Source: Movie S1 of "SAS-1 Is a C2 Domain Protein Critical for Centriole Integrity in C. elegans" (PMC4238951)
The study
The authors examine sas-1, a Caenorhabditis elegans locus found in a screen for parental-effect embryonic lethal mutations. They compare early embryos with and without normal sas-1 function, looking at spindle assembly and at centrioles, small microtubule-based organelles, and they test maternal and paternal contributions separately.

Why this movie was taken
It is the wild-type (N2) reference for the movies of sas-1 mutant and RNAi embryos. A single embryo, about 50 µm long, is filmed by time-lapse differential interference contrast (DIC) microscopy, in one greyscale panel. There is no fluorescent marker or colour, so centrioles are not labelled. Filming starts at the time of pronuclear appearance. The stated interval is 5 s per frame, played at 10 frames per second; about half of the file's 557 frames are distinct. The printed clock (h:mm:ss, beside a frame number) counts from the start of the movie and runs from 0:00:00 to 0:46:20. No scale bar is visible in the first and last frames.

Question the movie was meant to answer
How do spindle assembly and the early cell divisions proceed in an embryo with normal sas-1 function?

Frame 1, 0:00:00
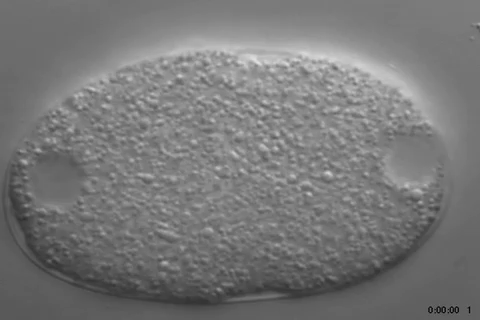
This is a fertilized C. elegans zygote that has finished meiosis but still holds its two parental genomes apart, in two pronuclei that stand out as smooth, round clearings because they exclude the yolk granules packing the cytoplasm. One lies near each end of the cell, the usual arrangement before migration: the oocyte pronucleus anterior, the sperm pronucleus posterior. Nothing here yet tells the two apart.

The cortex already pulls away slightly from the eggshell on both sides near mid-length. This is probably the start of the pseudocleavage furrow, which in other work accompanies actomyosin flow toward the anterior and the establishment of PAR polarity.

The oocyte loses its centrioles, so the sperm brings in the only pair. Known work shows that these two centrioles recruit maternal pericentriolar material, separate as two centrosomes, and nucleate the microtubules that bring the pronuclei together and build a bipolar spindle. Each must also seed a new centriole, made from maternal protein, if the daughter cells are to have two spindle poles. The experiment therefore reads centriole integrity through spindle assembly across successive divisions, with paternal and maternal defects expected to show at different times. Centrioles are unlabelled, so this wild-type embryo supplies the normal sequence for comparison.

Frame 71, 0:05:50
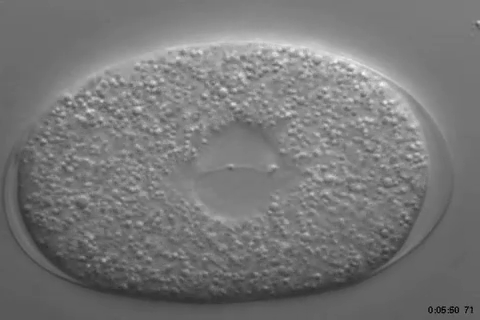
The zygote has brought its two genomes together and turned them into line for the first mitosis. The pseudocleavage furrow deepened within the first minute or two and was gone by about 3:55, confirming the earlier guess. Both pronuclei swelled and moved inward, slowly at first. The oocyte pronucleus then sped up, covering roughly 13 µm in the minute before contact, and met the sperm pronucleus in the posterior half. This asymmetry supports the polarity assigned earlier. In other work, dynein pulls the oocyte pronucleus along microtubules of the sperm asters.

The joined pair then moved to the cell centre and rotated, its interface swinging from steep to nearly parallel with the long axis. Yolk-free patches now flank both ends of that interface, probably marking two separated centrosomes and their asters, on the anterior–posterior axis. The sperm centrioles therefore seem to support two working poles. The pronuclei remain distinct, so no spindle is visible yet.

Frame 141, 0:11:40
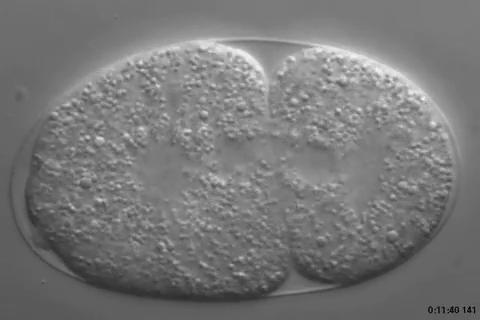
The zygote has run its first mitosis on a bipolar spindle and is splitting into a larger anterior cell, AB, and a smaller posterior one, P1. The pronuclei shrank and lost their boundaries by about 7:45, leaving a yolk-free spindle. It lengthened from about 15 µm at 8:00 to 27 µm by 9:45, moving its posterior pole nearer the cortex. From about 8:40 it also rocked: the posterior pole swung up to 4 µm across the long axis roughly every 25 s, damping by about 10:45. In other work, such swings reflect cortical force generators (PMC3998942), with PAR polarity favouring posterior pulling by GPR-1/2, LIN-5 and dynein.

The furrow began on one side near 9:45 and cut deeply before the opposite side followed, so the actomyosin ring probably closes off-centre; full separation is not yet resolved. Yolk-free nuclei are re-forming beside the cleavage plane. The posterior aster has flattened across the axis, probably as microtubule pulling disperses its pericentriolar material (as known for this stage, PMC13643532).

Two working poles confirm the earlier reading of the sperm centrioles, but whether each seeded a new centriole will show only when AB and P1 build spindles.

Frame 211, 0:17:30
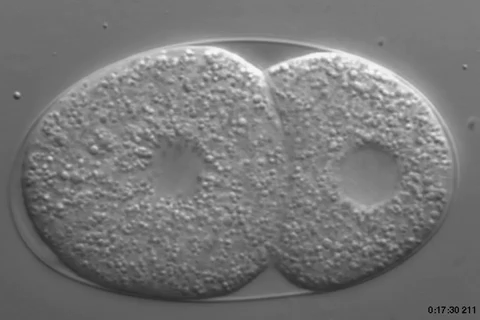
AB and P1 have separated and passed into interphase, each preparing its own first mitosis. A membrane spans the midplane by about 12:40. Both nuclei swelled and rounded up as their re-formed envelopes imported material, and moved away from the cleavage plane toward their cell centres. AB's nucleus followed the yolk-free track leading to its old aster, so microtubules and dynein probably coupled it to the centrosome.

AB's nucleus was smooth and about 7 µm wide at 16:30 but now looks nearer 5.6 µm with a ragged margin, while P1's stays sharp and has grown slightly. Envelope breakdown is one reading, but a nucleus lying partly out of the focal plane would look the same, and no spindle-shaped clearing has replaced it, so mitotic entry is not shown. In other work, AB divides about 2 min before P1, with more PLK-1 and cyclin B3 in AB and stronger replication-checkpoint delay in P1 (PMC7859328).

After 16:30 the notch between the cells opened and their contact bowed into P1, suggesting that AB's cortex is becoming tenser than P1's. Neither cell shows a spindle, so centriole duplication remains untested.

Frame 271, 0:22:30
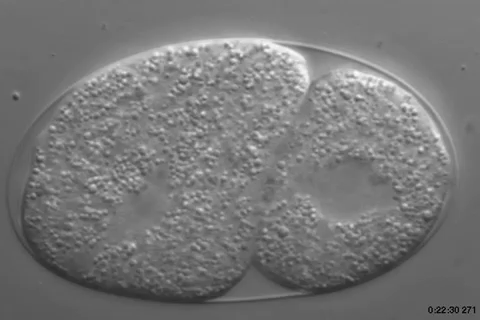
AB is pushing through mitosis ahead of P1, and its spindle is now probably elongating. AB's nucleus widened again to nearly 8 µm and was smooth and round by 19:10, so its envelope was still intact. The nucleus became ragged and shrank from about 20:00, leaving a yolk-free patch only about 4 µm wide by 21:40, which brackets probable envelope breakdown and spindle assembly.

Within the next 50 s AB stretched obliquely, one side sliding posteriorly over P1 and reversing the slant of their contact. In other work, this skewing of the AB spindle inside the confining eggshell sets the dorsal side, where ABp will lie. No furrow shows yet.

P1's nucleus enlarged and stayed round through 21:40; its clearing is now angular and drawn out along the anterior–posterior axis, probably around breakdown with centrosomes aligned on that axis. This fits a bipolar AB spindle and duplicated sperm centrioles, but two poles are not clearly resolved in either cell.

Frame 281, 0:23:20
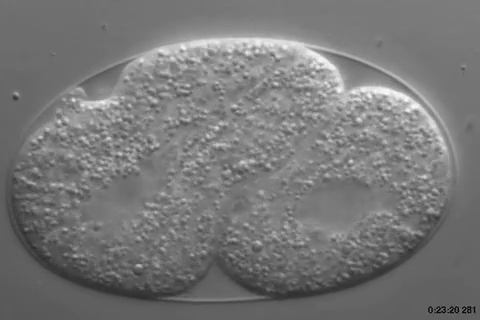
AB has left anaphase and begun cytokinesis, while P1 is still in mitosis. AB's cortex first flattened on its anterior-dorsal side near 22:45, then indented steadily into a broad notch several µm deep. No matching furrow shows on the opposite side, against P1, so AB, like the zygote, is closing its ring from one side. Probably RhoA-driven actomyosin is constricting where the spindle midzone and asters direct it.

AB also kept lengthening: its anterior end filled the gap at the eggshell, and its dorsal-posterior end slid about 4 µm further over P1. P1's ventral edge moved a similar distance forward beneath AB, tilting their contact further. This shear supports the earlier dorsal assignment, with ABa forming anteriorly and ABp dorsally.

P1's clearing has flattened into a lens along the anterior–posterior axis, probably its assembling spindle.

AB's furrow strengthens the case for a bipolar spindle, and so for duplicated sperm centrioles, although only its anterior yolk-free pole region is clear.

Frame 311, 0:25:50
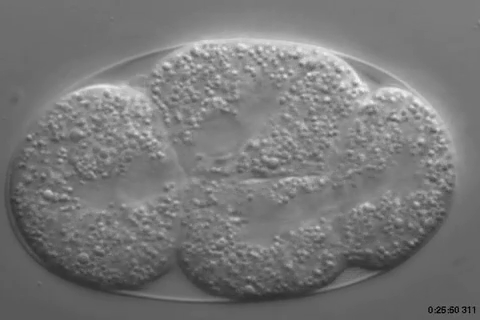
AB has completed its visible cleavage into ABa and ABp, and P1 has gone through anaphase and begun to furrow. AB's one-sided furrow crossed roughly 12 µm in about 75 s, reaching P1 by 24:35 with no opposing furrow visible, so the ring closed strongly off-centre. Nuclei then re-formed close to the new membrane: ABp's was distinct by 25:00, and a paler one is now clear in ABa, as expected when envelopes reassemble and import resumes.

P1's lens stretched steadily along the anterior–posterior axis to about 20 µm, with broad yolk-free areas at both ends, while its posterior half tilted dorsally. Its ventral cortex indented only after about 25:25, some 2.5 min behind AB. The notch lies posterior of P1's middle, foreshadowing a larger EMS and smaller P2, which fits known PAR-dependent asymmetry.

ABp now sits dorsally over the future EMS. Bipolar division in both cells strongly implies that each sperm centriole seeded a partner; in other work, failed duplication gives monopolar spindles here.

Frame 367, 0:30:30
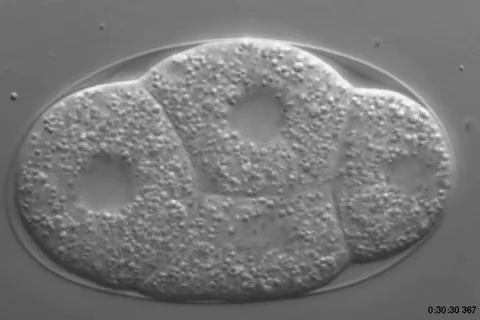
P1 has finished dividing, giving the four-cell embryo: ABa anterior, ABp dorsal, EMS ventral and the smaller P2 posterior. A membrane separates EMS from P2 by 26:35, confirming the unequal cut. The cells are now in interphase. ABa's and ABp's nuclei grew rounder and moved about 4 µm off their new membrane, ABp's mostly by 27:25, probably drawn along with their centrosomes. P2's nucleus became distinct within a yolk-free arc that lay on its posterior side until about 28:10, probably remnants of a flattened aster. EMS's nucleus stays faint, perhaps out of focus.

The deep ventral cleft between ABa and EMS closed quickly, from about 5 µm deep at 26:30 to about 2 µm by 27:50, then thinned to a shallow wedge by 29:45. This follows soon after P1's cytokinesis, so cortices probably softened after mitosis while adhesion spread their contacts. P2 touches ABp and EMS but not ABa in this plane; in other work, it signals through Notch to ABp and Wnt to EMS.

No spindle is visible. The next ones will test whether centrioles built in the embryo can themselves duplicate.

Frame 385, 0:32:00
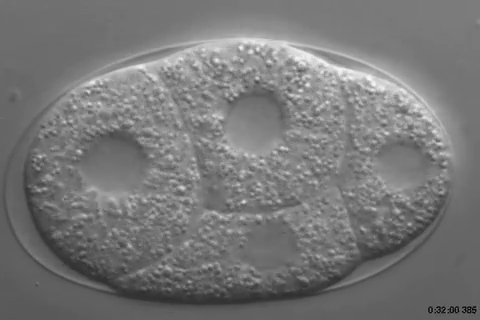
The four cells remain in interphase, probably moving toward prophase: all four nuclei are smooth and whole, so no envelope has broken down. EMS's nucleus and a sharper P2 nucleus appeared abruptly at 30:50 as the focal plane shifted, which supports the earlier guess that EMS's was out of focus. ABa's nucleus looks wider, about 7 rather than 6 µm, but most of that came with the same refocus, so growth by import and DNA replication is likely but not measured here. It then drifted about 2 µm dorsally.

The cells are also packing more tightly. The dorsal notches on both sides of ABp grew shallower, and ABa drew back about 1 µm from the anterior eggshell. EMS now tapers forward beneath ABa, though the refocus may have helped reveal this. Adhesion and cortical tension probably drive this compaction.

Small yolk-poor areas beside the ABa and ABp nuclei could be centrosomes enlarging before mitosis. ABp's clear anterior-ventral corner may instead be thin cytoplasm near the contact. Without spindles, the second round of centriole duplication remains untested.

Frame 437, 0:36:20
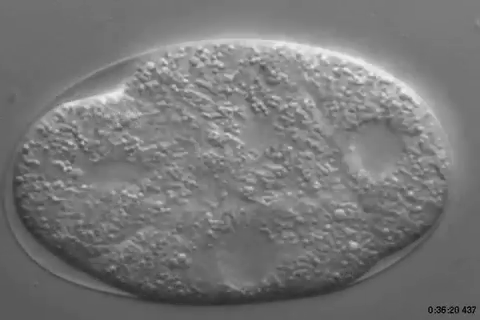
ABa and ABp have entered mitosis together, while EMS and P2 lag. The ABa and ABp nuclei turned ragged at about 34:10 and shrank through 35:35, ABp's almost vanishing, which probably marks envelope breakdown and spindle assembly. EMS's nucleus stayed whole, enlarging to about 8 µm by 35:35; its margin is now diffuse, perhaps approaching breakdown, and P2's nucleus is still intact. This order fits the known AB, EMS, P2 sequence, in which cell-cycle regulators are unequally inherited.

P2's dorsal contact with ABp slid about 7 µm anteriorly by 35:35, and its nucleus moved forward and dorsally, filling the dorsal gap. In the last 45 s a notch opened dorsally near ABa, and ABa pushed toward the anterior shell. The focus hops between levels from 36:05, some showing a much deeper notch than others, so its depth and speed are uncertain. This could be mitotic stiffening, ABp sliding forward or an early ABa furrow; smeared granules hide the ABa–ABp membrane.

ABa's clearing is flattened, but no pole pair is resolved. In other work these spindles lie largely left–right, so second-round centriole duplication remains unproven here.

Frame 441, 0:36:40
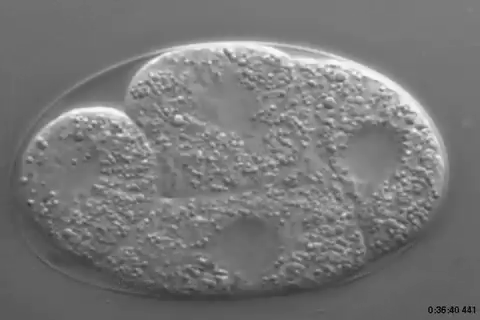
ABa and ABp are probably in anaphase, with spindles running largely through the depth of the embryo, so each focal level catches a different part. The focus shifted at about 36:36 and again by 36:40, so abrupt changes are mostly views of other depths, not movement. Five seconds apart, ABp shows a yolk-free zone first posteriorly, then about 8 µm more anterior and dorsal. These are plausibly its two spindle poles, skewed as known from other work, where left daughters end up more anterior. ABa likewise shows a broad anterior yolk-free area. This is the best hint so far that the second round of centriole duplication succeeded, though no paired poles share one plane.

The dorsal notch deepens into a cleft between ABa and ABp, so it is their boundary rather than an early ABa furrow.

EMS's nucleus is round and sharp-edged at 36:26, so the earlier diffuse margin was probably focus; yolk-poor areas flanking it could be centrosomes preparing for mitosis. P2's nucleus also remains intact.

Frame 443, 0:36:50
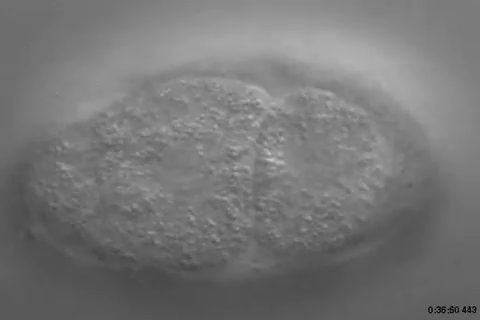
The embryo has not reorganized in these 10 s. The focus has moved to a level near one lateral surface, so EMS's and P2's nuclei are out of view, not broken down, and the wide cells of the midplane give way to shallow caps.

At this depth a steep membrane near mid-length separates an anterior cell mass from a posterior one, with a notch where it meets each edge. It was not seen at the midplane, and it holds steady from 0:36:46 to 0:36:50, so it is an existing contact, not a furrow that has just cut through. It could divide ABa from ABp, whose spindles should run toward this side, or ABp from P2; this view does not settle which.

Both masses have a faint yolk-poor centre. If they are ABa and ABp, these are plausibly the lateral asters of left–right spindles, which would support the earlier reading. Opposite poles are not seen together, so second-round centriole duplication remains unproven.

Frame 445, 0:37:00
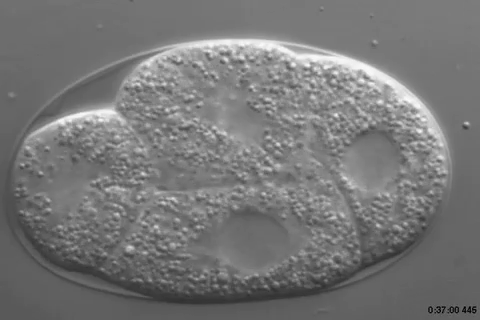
EMS and P2 have not yet entered mitosis: with focus back at mid-depth, both nuclei are round and whole, confirming that their absence at 0:36:50 was only a change of level. The four-cell arrangement holds, with almost no movement between 0:36:55 and 0:37:00.

EMS's nucleus now lies between tapered yolk-free areas, the anterior one clearer. They probably mark two separated centrosomes and their asters, roughly along the anterior–posterior axis. In other work, Wnt and Src signaling from P2 aligns the EMS spindle this way, but no turning is seen here.

ABa and ABp show irregular yolk-poor centers without a nuclear outline. In ABp this is an oblique patch, plausibly the middle of a spindle running left–right. Such a division would furrow nearly parallel to this plane, so the lack of an inward notch does not rule out cytokinesis having begun. Two poles are still not seen together, leaving second-round centriole duplication likely but unproven.

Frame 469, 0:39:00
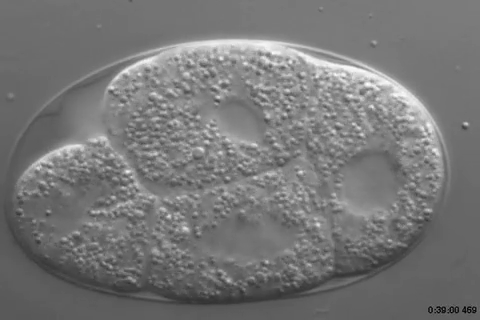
ABp's lineage has left mitosis, while EMS is entering it. ABp's yolk-poor center became a small, smooth nucleus by 37:40, now about 5.5 µm wide with a yolk-free tail on its anterior side, probably its centrosome. This is as expected when an envelope re-forms around separated chromosomes. It probably belongs to one left–right daughter, the sister lying at another depth. ABa's territory still shows no clear nucleus, probably because of focus.

EMS's nucleus spread along the anterior–posterior axis and lost its sharp margin from about 38:00, leaving a ragged lens. Envelope breakdown is likely, with the spindle assembling on the axis marked earlier by the flanking asters. P2's nucleus stays intact, moving about 2 µm ventrally with its cell still lagging.

The dorsal edge of ABa's territory dropped about 4 µm ventrally and the cell spread back against EMS as ABp's bulged forward, consistent with skewed left–right divisions. A monopolar cell can also rebuild a nucleus, so only two daughter nuclei, or two EMS poles, would settle duplication.

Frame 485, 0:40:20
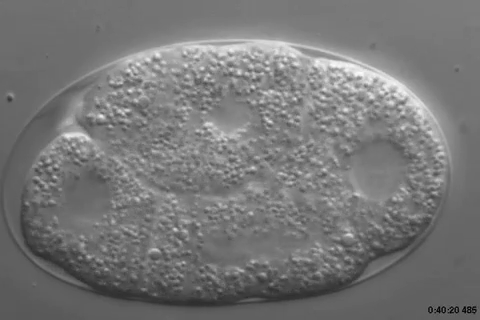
EMS is carrying its mitosis forward and is probably in anaphase. Its ragged lens has flattened and stretched along the anterior–posterior axis from about 12 to 14 µm, and its ventral-posterior end has slid gradually about 3 µm beneath P2, deepening the notch between them. This is what two poles moving apart would do, so it favors a bipolar spindle and second-round centriole duplication, though discrete poles are not resolved. A thin gap has just opened between EMS's ventral cortex and the eggshell beneath the lens, absent at 40:05 and first visible at 40:15; it may be the first sign of a furrow. P2's nucleus stays round and whole, preserving the lag.

ABa's territory now contains a smooth nucleus, already suggested by a growing clearing at 39:25 and distinct by 40:05. A focus shift near 39:35 sharpened it, but envelope re-formation in a left–right ABa daughter is likely, matching ABp's lineage. The ABp-side nucleus looks smaller and rougher, probably because it lies partly out of focus.

The ABp-side cell also spread anteriorly, narrowing the dorsal gap above ABa's territory. Cortical relaxation after mitosis and adhesion probably contribute, although the refocus exaggerates the change.

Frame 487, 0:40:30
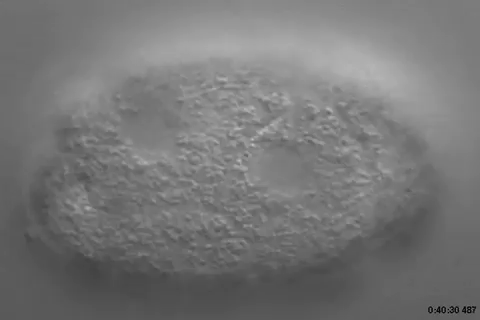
The embryo probably now shows the missing halves of both AB divisions. Focus jumped to one lateral side between 0:40:26 and 0:40:30, exposing two smooth, re-formed nuclei about 7 µm wide, so the new arrangement is a different depth, not movement. They sit roughly 12 and 8 µm from the ABa- and ABp-territory nuclei seen at mid-depth, farther than a nucleus could travel in 5 s. They are most likely their left–right sisters, and a fine oblique membrane runs between them. Both lie posterior of their presumed sisters, which suggests the right daughters, ABar and ABpr, given the known skew.

Two nuclei per AB lineage imply bipolar spindles, and so strongly support successful second-round centriole duplication, though the pairs share no plane.

By 0:40:26 the gap under EMS's ventral cortex had widened slightly beneath its stretched lens, so cytokinesis was probably starting. P2's nucleus was still whole, with a yolk-poor patch on its dorsal side, perhaps a centrosome. Both are hidden at this level.

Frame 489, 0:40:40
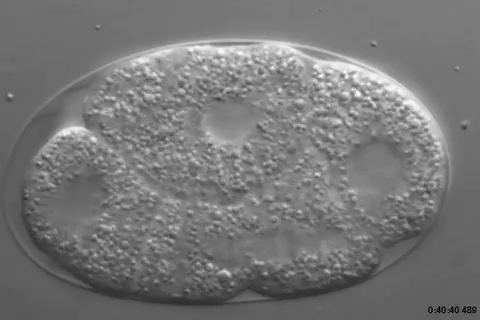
EMS is now probably in anaphase and in early cytokinesis. Its yolk-free lens spans about 16 µm along the anterior-posterior axis, slightly more than at 40:20. The gap first seen at 40:15 has become a ventral notch beneath the anterior-middle part of the lens, deepening between 0:40:35 and 0:40:40. It lies roughly 11 µm posterior of the ABa-EMS border, so it is EMS's own cortex folding in, not that contact reopening. It is probably EMS's first furrow, actomyosin constricting from the free ventral side and separating anterior MS from posterior E.

With focus back at mid-depth, the ABa- and ABp-territory nuclei reappear close to their earlier positions. This supports reading the pair at 0:40:30 as their sisters.

P2 still lags. Its clearing is roughly 7 µm across, with yolk-poor extensions dorsally and ventrally, plausibly two separated centrosomes. A bipolar EMS and a two-centrosome P2 would both fit successful second-round centriole duplication.

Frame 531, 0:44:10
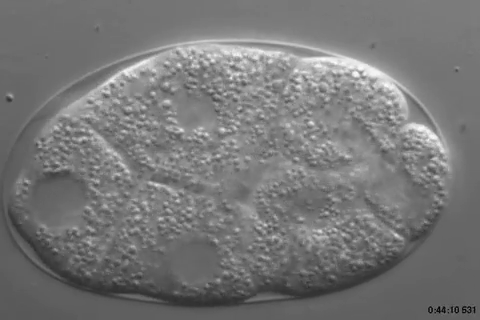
EMS has divided into anterior MS and posterior E, and P2 has followed nearly 3 min later and is now well into furrowing. EMS's ventral furrow deepened steadily: by 41:15 it sat between two yolk-free pole regions in one plane, and by 41:50 a partition ran inward from it. MS's nucleus re-formed from about 42:25. E showed a small clear patch, probably its own nucleus, by 42:20, but it left view when the focus shifted near 42:40.

P2's clearing lost its round outline by 41:50, then stretched along a dorsal-anterior to ventral-posterior line, reaching about 13 µm by 43:35. Its furrow has cut in from the posterior-dorsal cortex since about 43:05, placing the probable C cell dorsally and the smaller P3 ventrally beside E. In other work, P2 reverses its polarity this way.

EMS's two poles and P2's stretched spindle make second-round duplication convincing. One of these sister cells should carry only embryo-built centrioles, so those evidently duplicate too.

ABa- and ABp-territory cells closed their dorsal cleft, probably by interphase relaxation and adhesion.

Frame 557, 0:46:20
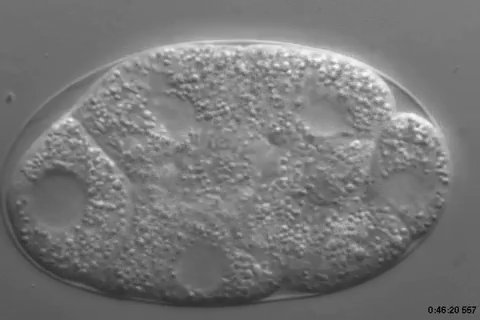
P2 has finished dividing into dorsal C and posterior P3, completing an eight-cell embryo if each AB daughter cleaved into left-right sisters as inferred. P2's furrow had become a membrane leading in from the posterior-dorsal notch by 44:30. C's ragged yolk-free area then gathered into a nucleus, recognizable by 45:35 and now smooth and about 5.5 µm wide, as expected from envelope re-formation and import. P3's broad clearing has also rounded up, probably as its nucleus. E's dorsal-posterior tip appears to wedge between C and P3, leaving their contact mainly near the notch.

The dorsal gap between the ABp-side cell and C closed and the MS-E cleft shallowed, probably through post-mitotic relaxation and adhesion, though focus shifted slightly at the end. The visible AB-descendant and MS nuclei remain whole, so no new mitosis has begun.

Two daughters from P2 strengthen the case for second-round centriole duplication; the next round lies beyond the movie.

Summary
The zygote used centrioles brought by the sperm, unlabelled here and so inferred, to organize microtubules that joined the parental genomes and built a bipolar spindle. The oocyte pronucleus met the sperm pronucleus posteriorly, and by 5:50 the pair had centred and rotated onto the long axis. The spindle assembled around 7:45, elongated and shifted posteriorly by 9:45 while its posterior pole rocked across the axis about every 25 s, and a membrane separated larger AB from smaller P1 by about 12:40. AB furrowed from about 22:45 and P1 from about 25:25, giving ABa, ABp, EMS and smaller P2. Between spindles, nuclei re-formed, swelled and moved from new membranes, probably with their centrosomes. ABa and ABp entered mitosis from about 34:10, probably dividing left–right. EMS began furrowing at about 40:15–40:35 and P2 at about 43:05, giving MS, E, C and P3. By 46:20 the embryo probably had eight cells. PAR-dependent polarity, known from other work, probably explains the size and timing differences.

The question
The movie answers this clearly for the first division and well, though partly by inference, for later ones. With normal sas-1 function, the zygote builds a bipolar spindle, shown between 7:45 and 9:45, and cleaves unequally. Both daughters then divide: AB furrows at 23:20 and P1's spindle stretches to about 20 µm by 25:50, implying that each sperm centriole seeded a partner. EMS shows two pole regions at 41:15, and P2's spindle is stretched at 43:35, supporting another successful duplication. ABa and ABp rest on nuclei seen at different depths (40:26–40:30). By contrast, in the sas-1(t1476) embryo of Movie S3, furrows regress and several nuclei rebuild together in one cell. One embryo without centriole labels cannot show centriole structure, parental contributions or what sas-1 itself does.

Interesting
AB's furrow advanced from one side, crossing about 12 µm in 75 s without a visible opposing furrow (23:20–24:35). AB also furrows from its free side in Movie S6, a mutant oocyte fertilized by control sperm. Contact with P1 may restrain the ring there; in the zygote, which has no neighbour, one-sided furrowing depends on anillin (PMC12013513). The asymmetry is clear in this plane; its cause is uncertain. Imaging labelled myosin and anillin in three dimensions, in intact embryos and isolated AB cells, would test this.

The ABa–EMS cleft closed mainly between 26:30 and 27:50, soon after P1's cytokinesis, and dorsal gaps narrowed after later divisions. Cortical softening after mitosis plus adhesion may compact the embryo each interphase. I am moderately sure of the cycle, although refocusing exaggerates some changes. Cortical tension measurements and E-cadherin (HMR-1) depletion could test it.

E's dorsal-posterior tip appears to wedge between C and P3 from about 45:10, before the small focus shift at the end, which could limit their contact and signaling. Confidence is low, because the cell borders are hard to trace in one plane. Membrane-labelled three-dimensional imaging in several embryos would show whether the contact really shrinks.

